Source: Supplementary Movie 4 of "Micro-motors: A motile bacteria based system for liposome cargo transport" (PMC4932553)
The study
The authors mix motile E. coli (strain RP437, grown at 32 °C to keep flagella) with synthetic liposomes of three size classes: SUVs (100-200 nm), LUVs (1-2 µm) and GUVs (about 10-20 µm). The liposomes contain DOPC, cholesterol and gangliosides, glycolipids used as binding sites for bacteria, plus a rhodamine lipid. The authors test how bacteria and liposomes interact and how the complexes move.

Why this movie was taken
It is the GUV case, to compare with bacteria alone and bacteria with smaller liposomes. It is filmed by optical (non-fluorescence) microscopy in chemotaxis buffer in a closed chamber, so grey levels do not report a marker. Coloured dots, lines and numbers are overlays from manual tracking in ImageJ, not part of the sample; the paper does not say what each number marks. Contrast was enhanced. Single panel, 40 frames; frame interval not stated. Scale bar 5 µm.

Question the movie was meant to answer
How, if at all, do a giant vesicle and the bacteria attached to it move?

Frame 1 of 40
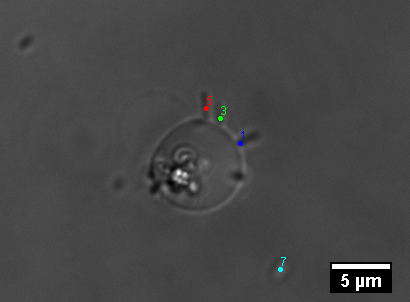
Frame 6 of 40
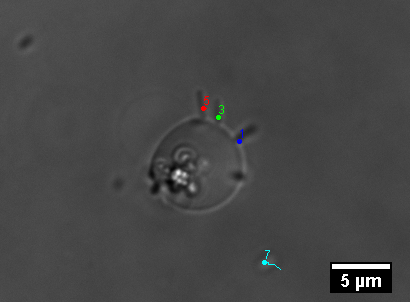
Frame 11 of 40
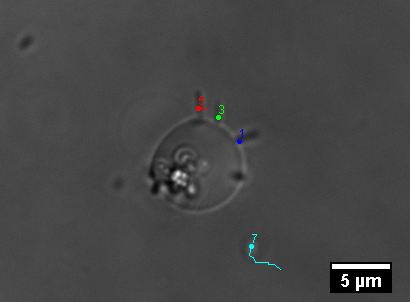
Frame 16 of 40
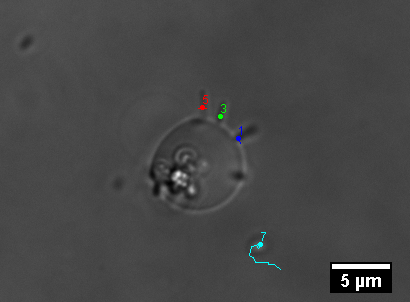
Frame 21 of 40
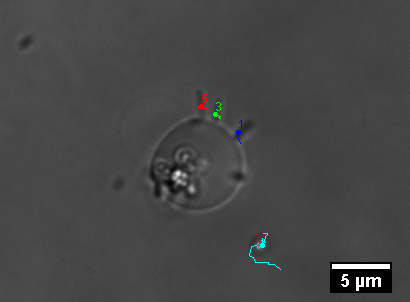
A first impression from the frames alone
The vesicle is stiller than a free sphere should be, pointing to anchoring. Seen: the vesicle centre shifts by less than 0.1 µm while a nearby untethered object wanders about 6 µm net. Established: in the same fluid, Brownian spread falls only with the square root of the inverse radius, so a free 8 µm sphere should still wander visibly. Inference: the vesicle is probably held by the chamber surface, in which case its immobility says little about whether bacteria are too weak to move a giant vesicle. If the object drifts or swims, the comparison weakens.

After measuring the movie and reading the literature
Giant vesicle looks too still to be free
In the one movie available (under a second long, by an inferred clock), the outline of a giant lipid vesicle carrying bacteria jiggles less than a free vesicle of its size should, so it may be stuck to something, and its failure to move then says little about how hard the bacteria push.

The decisive tests of anchoring (contact imaging, flow, bare vesicles) cannot be run on these files. What follows is one vesicle in one movie.

A giant vesicle floating in buffer should jiggle. The rim of this one, carrying several E. coli, shifts only 0.04-0.05 µm net over 40 frames, while a nearby object travels 6 µm. Injected Brownian tracks were recovered, so larger motion would have been seen. The first reader's observation stands.

The argument needs repair. The nearby object is not a passive ruler: its effective diffusion is over tenfold that of a passive bacterium, so it swims. The paper gives no frame interval, but its tabulated velocities divided by overlay-dot steps give 47-49 frames per second for 3 of 3 giant-vesicle marks, 3 of 3 free cells and one SUV track. The movie then lasts about 0.8 s, and the object swims at a normal 22 µm/s.

With that clock, a 4.1 µm-radius sphere should show a ten-frame mean squared displacement of 0.043 µm² in bulk and 0.010-0.015 near a wall. The whole rim shows 0.0007-0.001. Bulk-free motion is excluded by all five estimators I tried. Near-wall free motion is excluded by the whole rim (P <0.0001), but only weakly by the upper-left arc (P = 0.006) and not by internal debris (P = 0.10). A free body with 3-5% of bulk mobility would also fit the rim.

So the vesicle is probably, not certainly, held. By what is unseen. Averaging frames reveals a second faint outline touching it; it moves more than the rim and is not demonstrably fixed, so a vesicle pair with extra drag is a serious rival. Attached cell 1 shifts nearly 1 µm along the rim and debris moves 0.2 µm. A fluid membrane on a fixed body would allow this, as in vesicles deliberately bound to glass, but so would a loosely held one.

The paper attributes the residual motion to Brownian motion and looked for adhesion with a 3-D rendering that shows no contact zone. Figs 1B and 3G are stills; Fig. 4F is calculated. Its 2 µm/s matches hand-placed marks on attached cells, not the vesicle.

Vesicle sticking is a known hazard: the nearest study coats chambers against it and corrects for drift. What is new is only a measured mismatch in one published vesicle. It cautions against reading this movie as a propulsion test; it says nothing about other giant vesicles in the study.

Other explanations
1. Free, slowed by one nearby wall (about 12%). For: debris and upper-left arc do not firmly exclude it. Against: whole-rim P <0.0001 at D/D0 0.24.
2. Free but with heavier drag: joined to the second vesicle, about five attached cells, or squeezed between surfaces (about 25%). For: second outline; D/D0 of 0.03-0.05 cannot be ruled out (P 0.18, 0.023). Against: a doublet should add less than about twofold drag (inference).
3. Rim fit understates motion because shape change or focus change mixes with translation (3%). For: arcs disagree. Against: injected shifts recovered.
4. Object 7 as a Brownian ruler: rejected. MSD exponent 1.35-1.41 and an effective D near 5 µm²/s against the paper's 0.22 for a bacterium: it swims, given the inferred clock.
5. Opposed bacterial pushes cancelling: would not remove thermal motion (established physics).

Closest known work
PMC4932553 (source, opened): same vesicle; considers adhesion, calls residual motion Brownian; does not track the vesicle centre.
PMC9407364 (opened, passages), the nearest other paper: E. coli inside GUVs, chambers BSA-treated 'to minimize vesicle adhesion', drift corrected with a bacteria-free vesicle; vesicles move at about 1 µm/s. Same: adhesion is a recognised hazard. Differs: bacteria inside; no test of stillness against Brownian expectation in the passages read.
PMC6137044 (opened, passages): GUVs deliberately bound to treated glass keep their shape while lipid domains stay mobile. Differs: covalent, no bacteria, GUV movement not quantified.
PMC5604384, PMC6023875 (abstract openings only): bacteria-driven bead swimmers.
Left as new: only a measured mismatch for one published vesicle, and the origin of the paper's GUV velocity.

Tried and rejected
Whole-patch registration gave 0.20-0.25 µm but includes moving debris; a rim-only masked fit replaced it, and both are reported. A first polar fit used a misplaced centre, redone in a check. Image centroids of object 7 scattered 3-4 px around the dots, so dots were used. Rigid rotation was not supported: cells at top and right shift counter-clockwise, debris moves outward. My earlier description of the second outline as static was tested and withdrawn. Rim steps were mostly uncorrelated with the two references, one y value -0.40, and rim y position correlated 0.72 with the left spot, which is at noise level, so a small shared drift is not excluded. The movie 1 static blob gave MSD 8e-3 at lag 10, noisier than the rim, and is not a usable reference; movie 5's surface-held cell spins about ten turns within 1.7 µm, but its tracker is rough.

